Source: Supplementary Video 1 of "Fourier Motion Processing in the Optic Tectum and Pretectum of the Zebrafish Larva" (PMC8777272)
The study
The authors show moving striped patterns to zebrafish larvae, record their eye movements, and separately image neuronal calcium in two visual brain areas, the optic tectum and pretectum.

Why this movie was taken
It belongs to the behavioural test of the stimuli. Larvae (7-9 days old, HuC:H2B-GCaMP6f, nacre background) are held in agarose with the eyes freed, lit by infrared (820 nm) and filmed from above; GCaMP is not imaged here. Three panels, labelled static square-wave, square-wave right and missing-fundamental right; the pattern is above, the larva below. The missing-fundamental pattern is a square wave without its fundamental Fourier component, shifted in quarter-cycle jumps, so its edges and its Fourier (luminance) motion energy go in opposite directions. "Right" is taken to mean the direction of the pattern's edges. Whether all panels show the same larva, the playback speed and the scale are not stated.

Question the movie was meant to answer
How do the eyes move, if at all, under each pattern, and in which direction are any slow rotations and fast resetting movements?

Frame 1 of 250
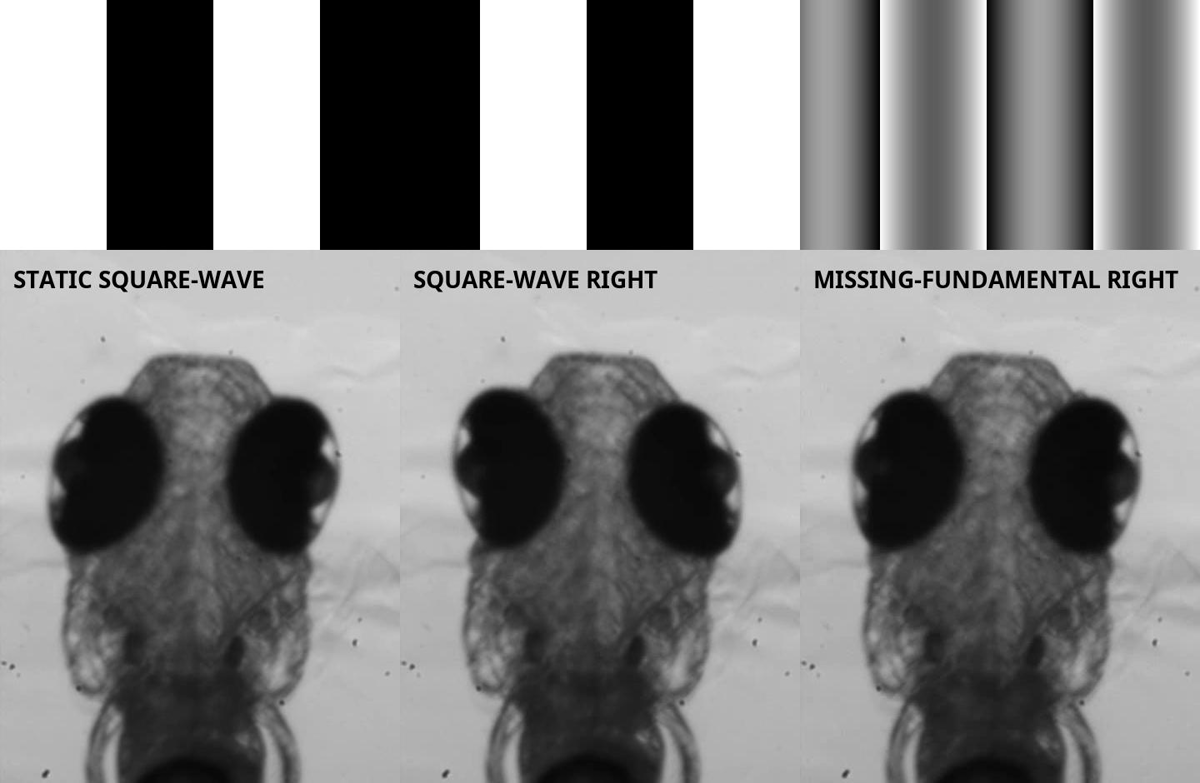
The system is the zebrafish optokinetic circuit, which stabilises the image on the retina. In larval zebrafish, direction-selective retinal ganglion cells signal drift to the pretectum, which drives hindbrain and oculomotor circuits. The lateral and medial recti then turn both eyes slowly with the scene, and fast saccades reset them. Here, agarose holds the head while the freed eyes can rotate. Nacre larvae lack skin melanophores but keep retinal pigment, so each eye stands out dark against the translucent head, its lens bulging sideways.

The static grating is the control for spontaneous movement, and the drifting square wave should evoke ordinary following. The missing-fundamental grating sets edges against motion energy: a quarter-cycle jump moves its strongest remaining component, the third harmonic, three-quarters of its own cycle forward, equivalent to one-quarter backward. Eyes driven by Fourier energy should therefore follow leftward, against the edges.

The eyes already sit at different angles. Under the square wave, both are turned anticlockwise relative to the static panel, the left eye's gaze more tailward and the right eye's more noseward, a conjugate leftward offset. Under missing-fundamental they are closer to symmetric. One frame gives position, not velocity, so these offsets could be spontaneous, or left from an earlier movement, and show no response yet.

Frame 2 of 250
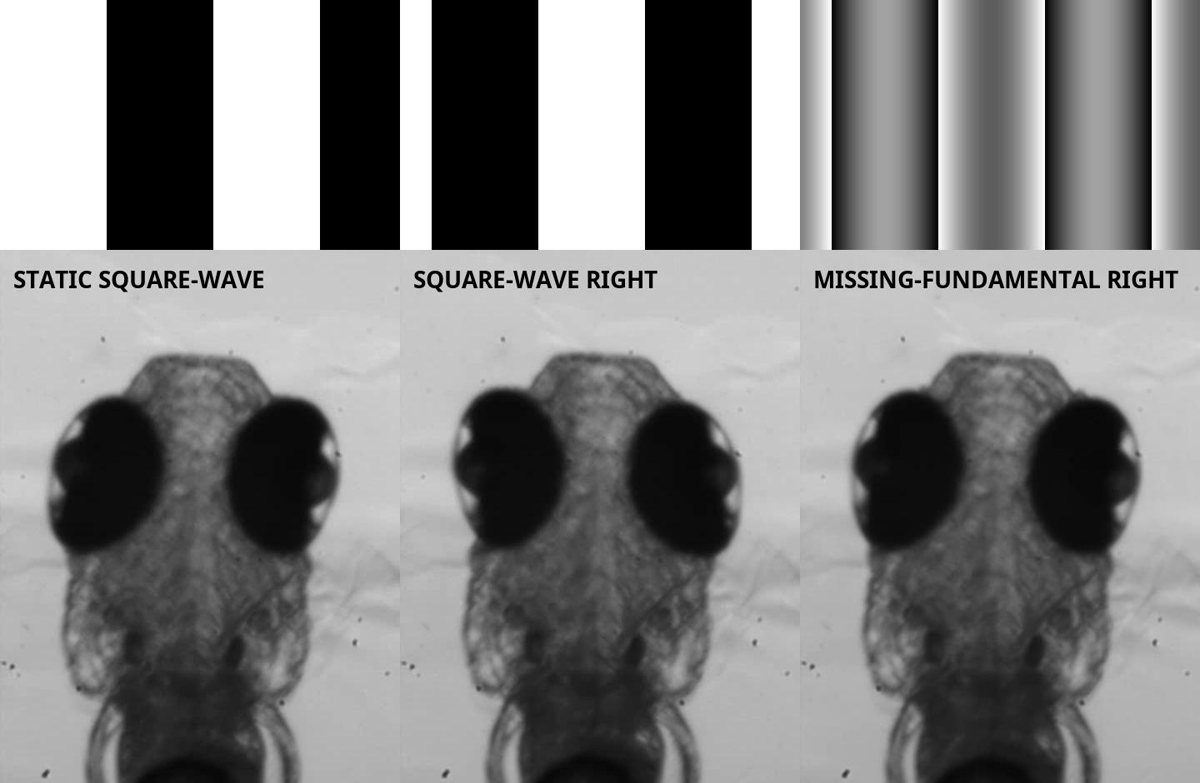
The optokinetic circuit is already turning the eyes under the square wave: both rotate about 2° clockwise, rightward with the pattern, in this single step. The left eye's gaze moves noseward and the right eye's tailward, a conjugate turn that needs the left medial and right lateral recti to pull harder. A response this brisk at the first visible step implies that pretectal motion drive was established before the clip begins, so the leftward starting posture is probably where an earlier leftward reset left the eyes.

Both moving patterns have jumped rightward by slightly more than a quarter cycle, confirming that the edges move right. Under missing-fundamental, that step leaves the third harmonic closest to a match about a fifth of its own cycle to the left, so motion energy now opposes the edges.

The missing-fundamental eyes turn at most half a degree, in the leftward, motion-energy direction, too little to count as a slow phase over one step. The static larva's eyes hold to within about 0.1°, so the square-wave turn is not ordinary unrest.

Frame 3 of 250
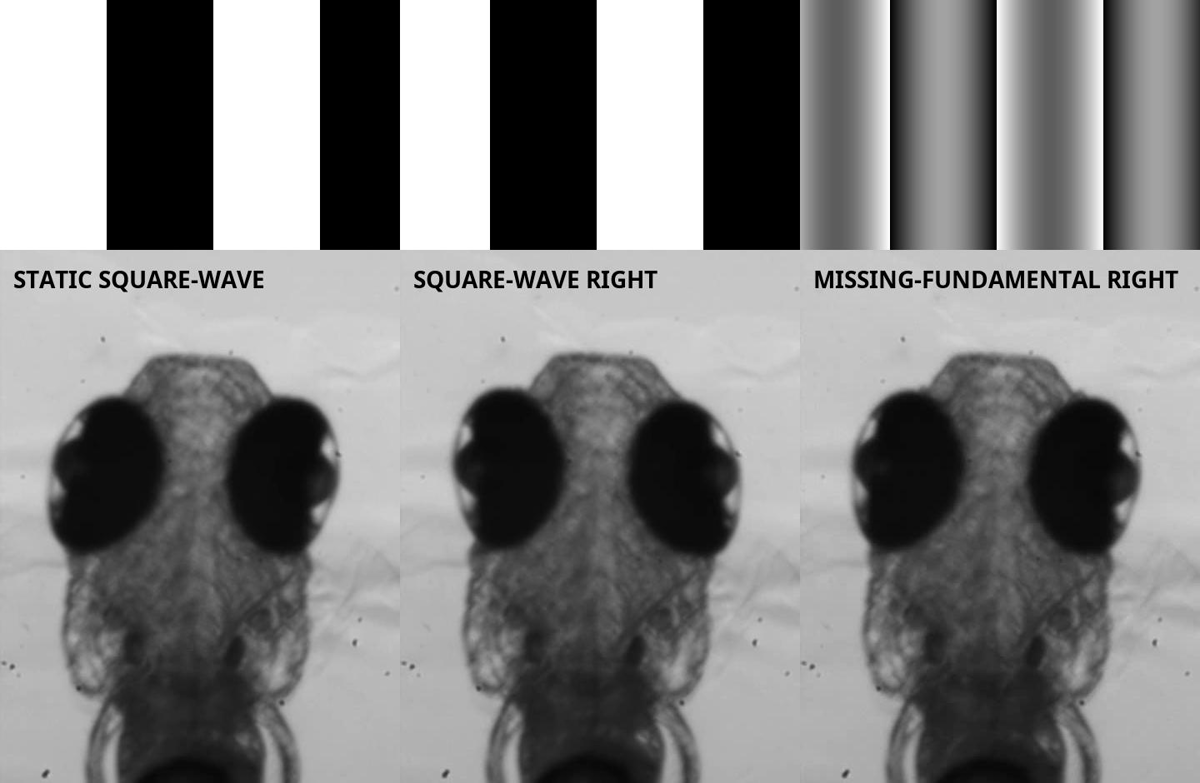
The square-wave larva continues its rightward slow phase, turning the left eye by another 2.4° and the right eye by 1.4°. Two successive turns of similar size in the same direction, one for each pattern step, are what sustained pretectal velocity drive to the oculomotor and abducens nuclei would produce, and are far too gradual for a saccade.

Under missing-fundamental, both eyes turn about half a degree leftward, against the edges and with the motion energy. Added to the previous step, the leftward turn is close to 1° in each eye and the same in both, so it is emerging as a slow conjugate movement opposite to the one under the square wave.

The static larva's eyes still hold within about 0.2°, with the two eyes changing in opposite senses. The hindbrain velocity-to-position integrator is therefore keeping gaze nearly steady there, and a conjugate drift of either kind is so far seen only with pattern motion.

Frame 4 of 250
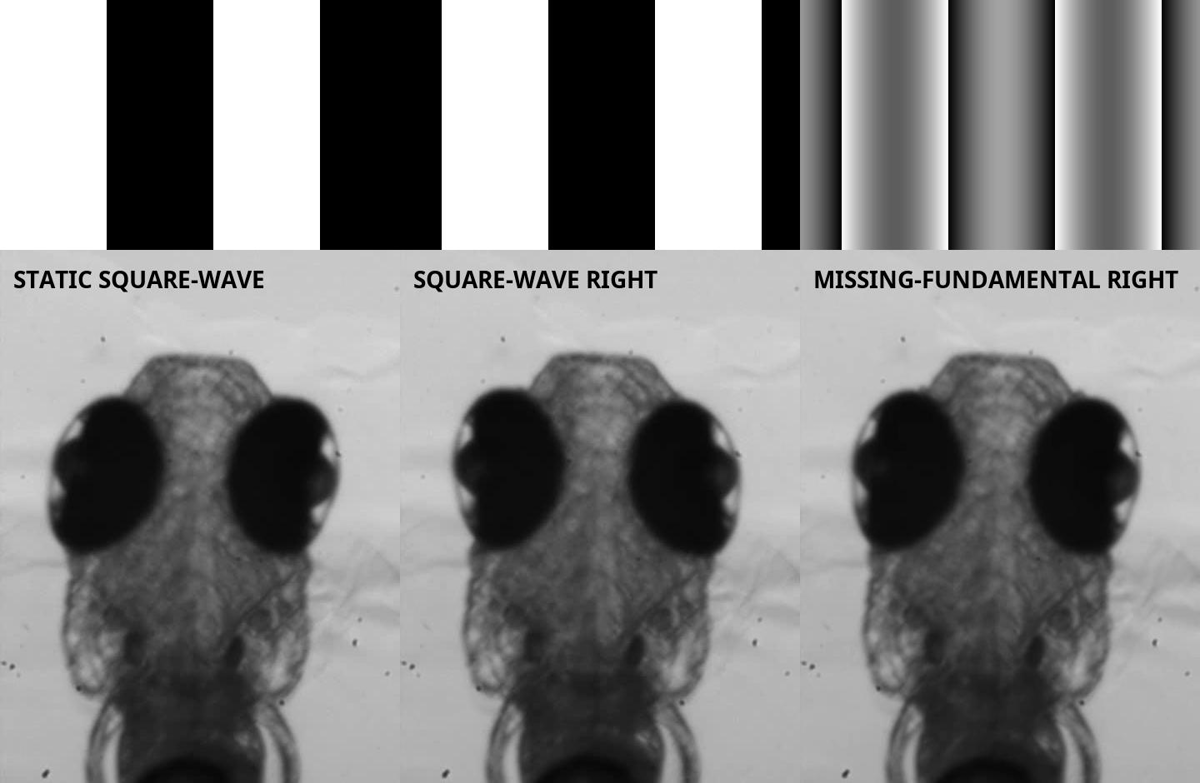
The two moving-pattern larvae are now clearly following in opposite directions. Under the square wave both eyes turn a further 1.5° rightward; under missing-fundamental both ease another 0.2–0.3° leftward, making about 1° since the start in each eye. The missing-fundamental movement matches motion energy and not the edges, which move right in both panels.

The comparison is sharp because the square wave contains the same leftward-stepping third harmonic. It also has the fundamental, three times stronger and stepping right, and with that component present the eyes go right. Removing it is accompanied by the weaker leftward drift, as expected if direction-selective retinal and pretectal cells respond to the strongest luminance component within their spatial range.

The square-wave gaze is moving back from its leftward offset, so a leak in the hindbrain gaze-holding integrator could add to the drive. The static larva holds an eccentric gaze without a comparable drift, which makes a leak alone an unlikely explanation. No reset occurs in any panel.

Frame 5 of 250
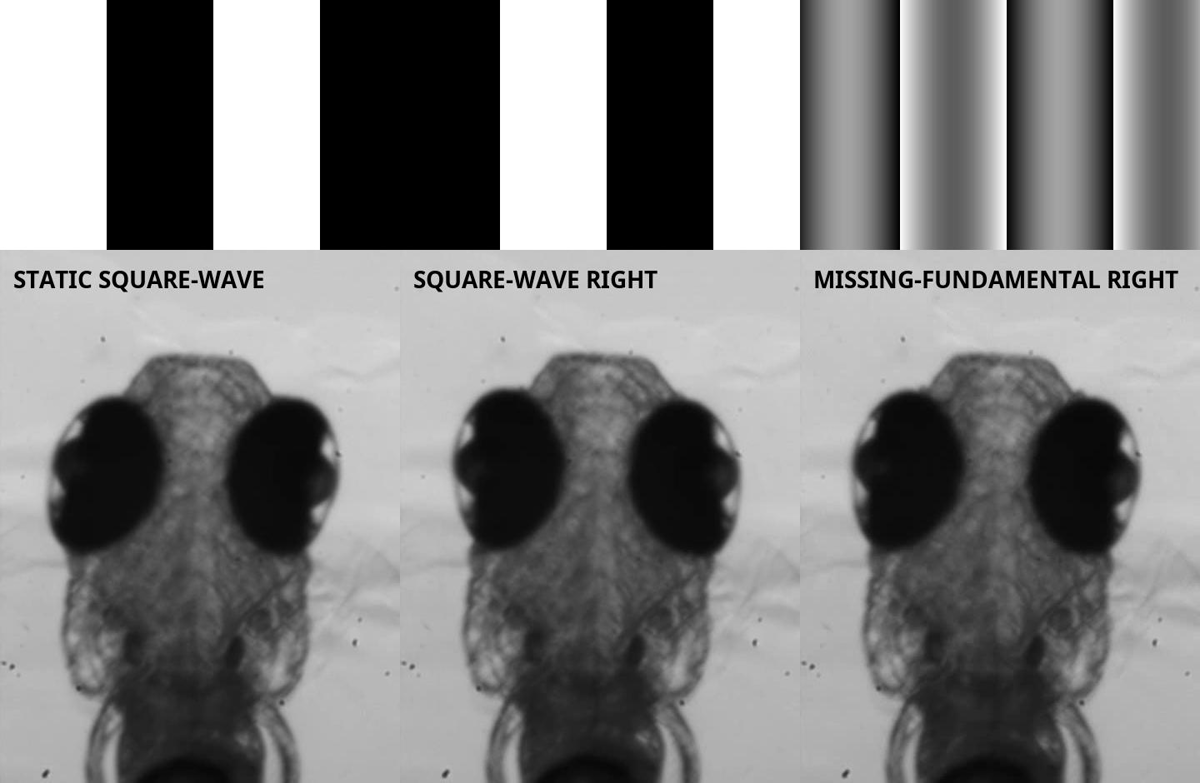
The square-wave larva has now turned its eyes about 7° rightward (left) and 6° rightward (right) over four steps in one uninterrupted slow phase. The speed, roughly 1.5–2° per step, is optokinetic tracking at a rate the pretectal and hindbrain velocity pathway can sustain, and no fast reset has broken into it.

Under missing-fundamental both eyes have turned about 1.3° leftward over the same steps, roughly a fifth as far and in the opposite direction. The edges have moved right through just over one period, whereas the third harmonic's shortest path has taken it about 0.7 of its own cycle leftward, only a quarter of the pattern's period. A small leftward turn therefore fits motion-energy following, and a small displacement need not mean a weak reflex.

The static larva's eyes have changed by no more than 0.3°, so neither movement is matched without pattern motion. The angular size of the pattern at the eye is not stated, so the gain of either response cannot be worked out.

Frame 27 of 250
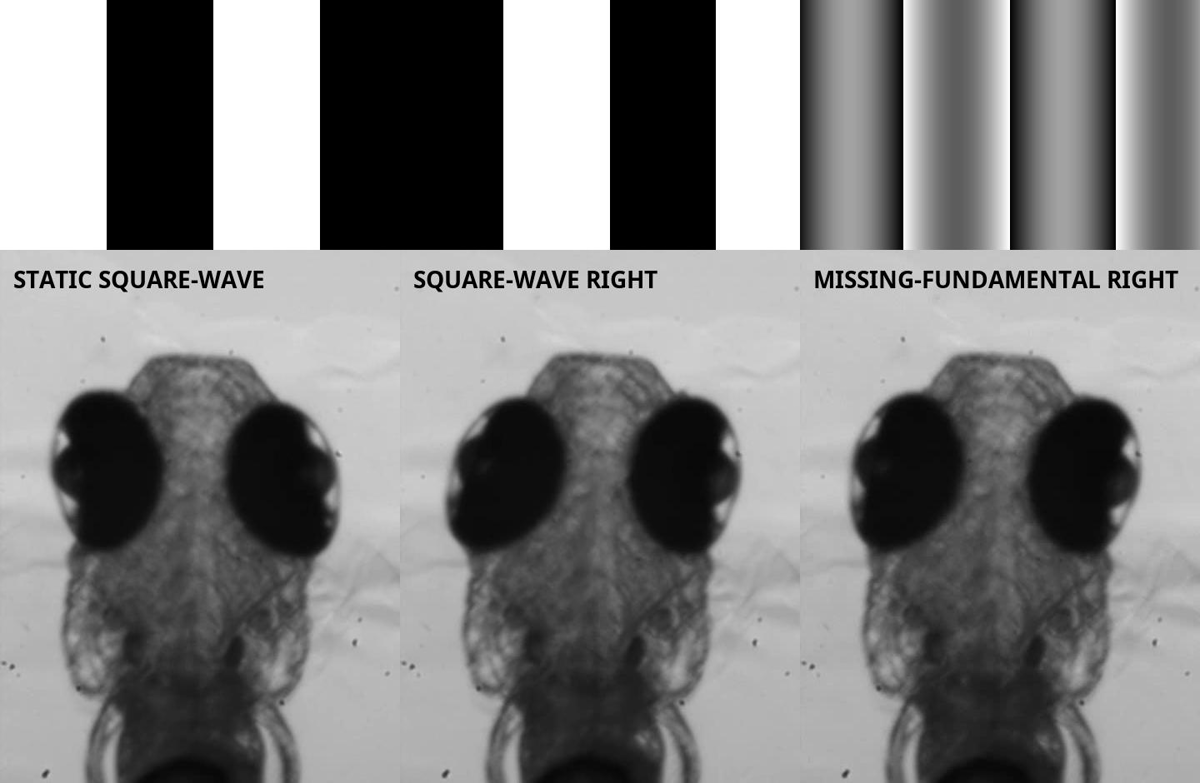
The square-wave larva has carried its gaze across the orbit in one continuous rightward slow phase, with no reset: the left eye turns a further 19° noseward and the right eye 12° tailward while the edges advance six periods. The turn slows from more than 1° per frame to a few tenths as the eyes become eccentric, as a leaky integrator and elastic pull would cause. The left eye's lead agrees with the stronger temporal-to-nasal slow phase reported in larval zebrafish (PMC6910917).

The missing-fundamental larva produces the mirror-image nystagmus. Both eyes drift left until frame 11, jump 12–13° rightward by frame 13, then drift left again by 5–6°. The net position is further right, but the slow phase runs with motion energy and the saccade resets it against that drift.

The static larva makes one spontaneous leftward saccade of more than 20° at frame 12. It then holds a gaze almost identical to the square-wave starting posture, drifting by less than 1.5°. Integrator leak alone therefore cannot explain the square-wave slow phase.

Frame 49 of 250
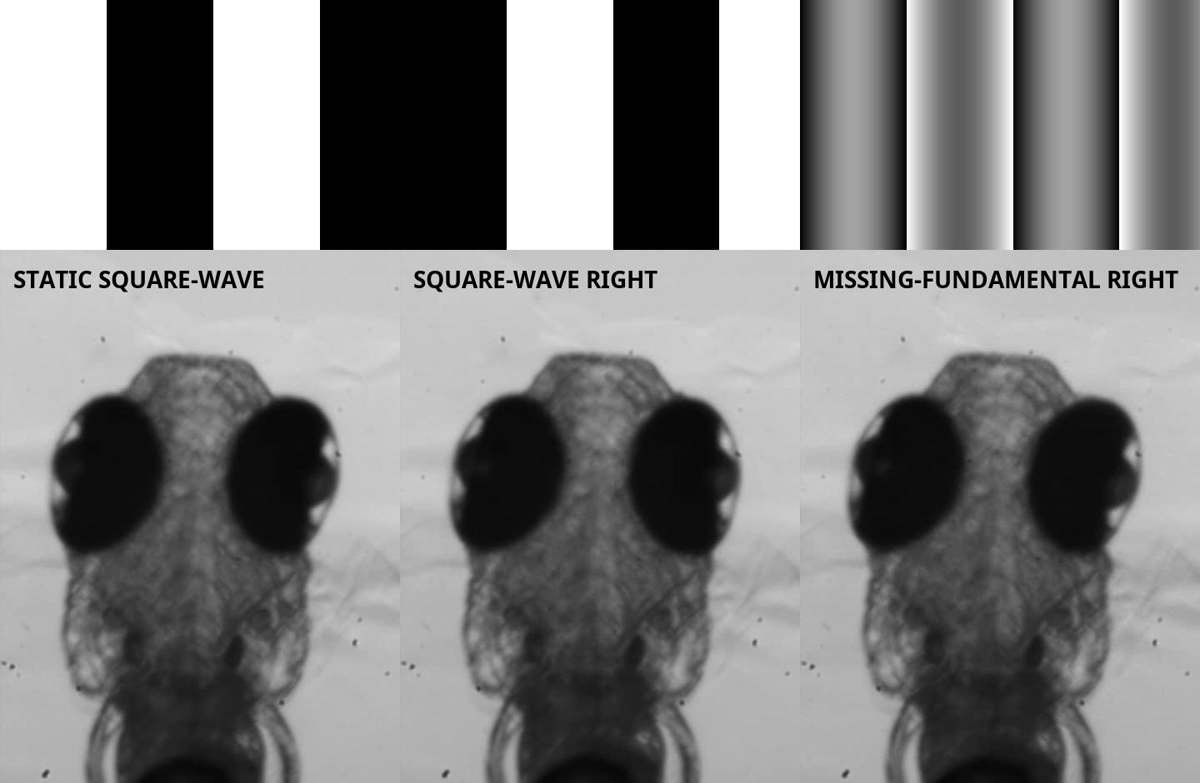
Both moving-pattern larvae complete a reset and start a new slow phase, in opposite directions. Under the square wave the rightward slow phase stalls at an eccentric gaze, the eyes jump leftward within one frame interval at frame 34, by 27° in the left eye and 19° in the right, and then rotate rightward again by 21° and 14°. The saccade returns them almost exactly to the clip's starting posture, so hindbrain burst neurons recentre the eyes past the midpoint and give the next slow phase its full range.

Under missing-fundamental the leftward drift continues by 4–5° until frame 42. A saccade at frame 43 then takes both eyes about 10° rightward, and by frame 49 they have drifted 2–3° back to the left. Slow phases thus go against the edges and resets with them, as motion-energy following predicts.

The static larva's eyes jump rightward by 17° and 25° in one frame interval at frame 44 and are then largely held, a spontaneous saccade and not a drift back to centre. Saccades alone therefore do not identify a visual response; the repeated slow drift between them does.

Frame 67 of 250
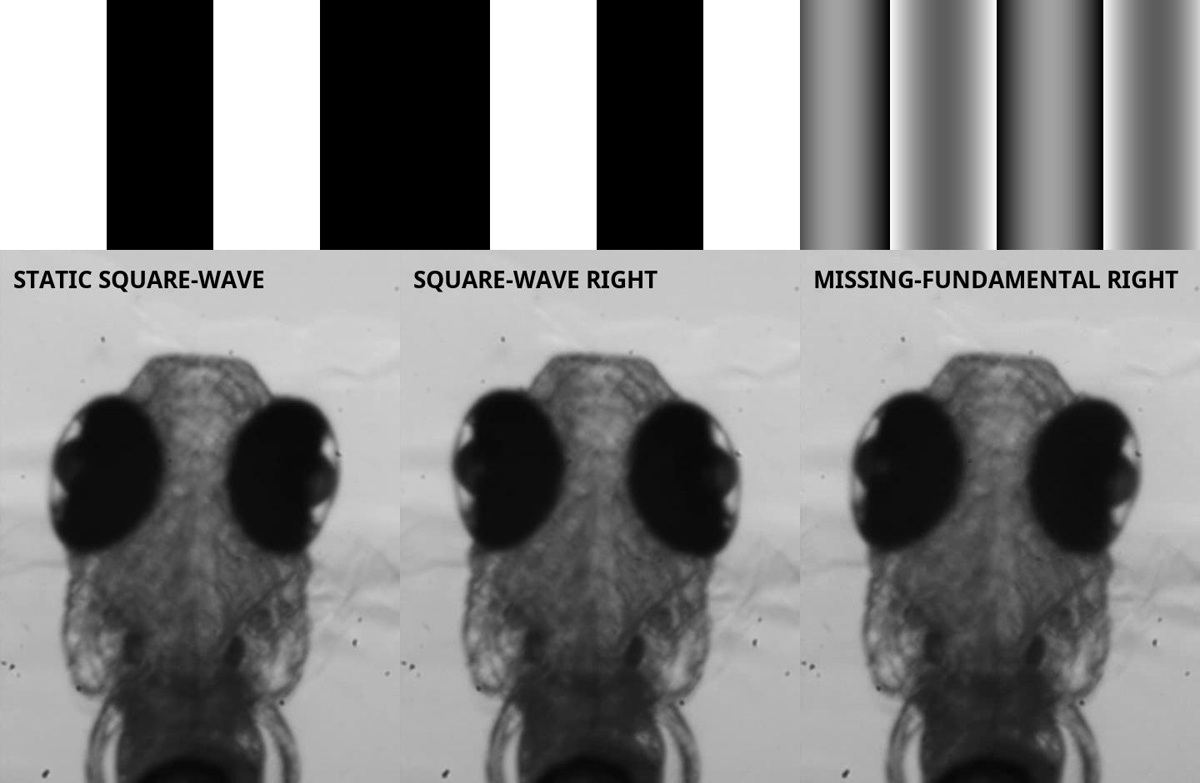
The square-wave larva runs another full cycle of optokinetic nystagmus. Its eyes rotate rightward by a further 5° until frame 61, swing leftward across frames 62–63 by about 26° in the left eye and 19° in the right, and then resume rightward rotation at about 1.5° per frame. The slow phase is fastest just after the reset and slowest at the eccentric end. The pattern's speed is constant, so the slowing arises in the larva, probably from integrator leak and the elastic load on the recti.

Under missing-fundamental both eyes drift leftward without interruption, by about 5° each, at a nearly steady 0.3° per frame. This is the clearest resolved slow phase against the edges so far, with no saccade in the interval to confuse it.

The static larva also keeps a rightward gaze, but its eyes creep by less than 2° and in opposite senses, both noseward. That disconjugate creep is what relaxation looks like here. It cannot account for the missing-fundamental drift, which is larger and carries both eyes the same way.

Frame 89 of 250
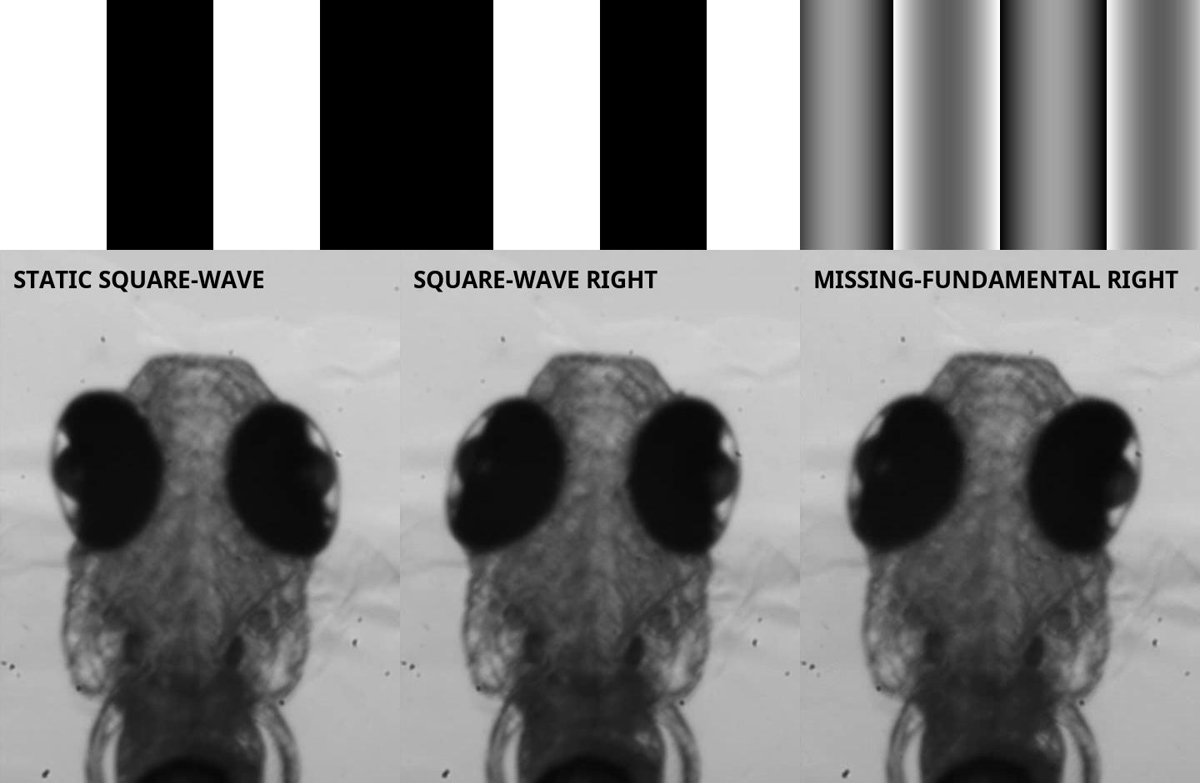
Under the square wave the eyes travel through one long rightward slow phase with no reset, the left eye by 19° and the right eye by 13°, slowing to about 0.3° per frame as they reach the eccentric rightward posture. They have not stopped, so the apparent pause is the tail of pretectal following near the end of the usable range.

Under missing-fundamental the leftward slow phase continues to frame 82, a rightward saccade at frames 83–84 takes both eyes about 11° back, and leftward drift restarts at once. By frame 89 the left eye has turned 3° and the right eye 2°, so both eyes take part. The drift is quickest in the first frames after the saccade, where post-saccadic relaxation may add to the visual drive, and then settles toward the earlier steady rate.

The static larva makes a leftward saccade of just over 20° in both eyes at frames 77–78 and then holds. It has again alternated from right to left gaze, with no slow phase beforehand to be reset.

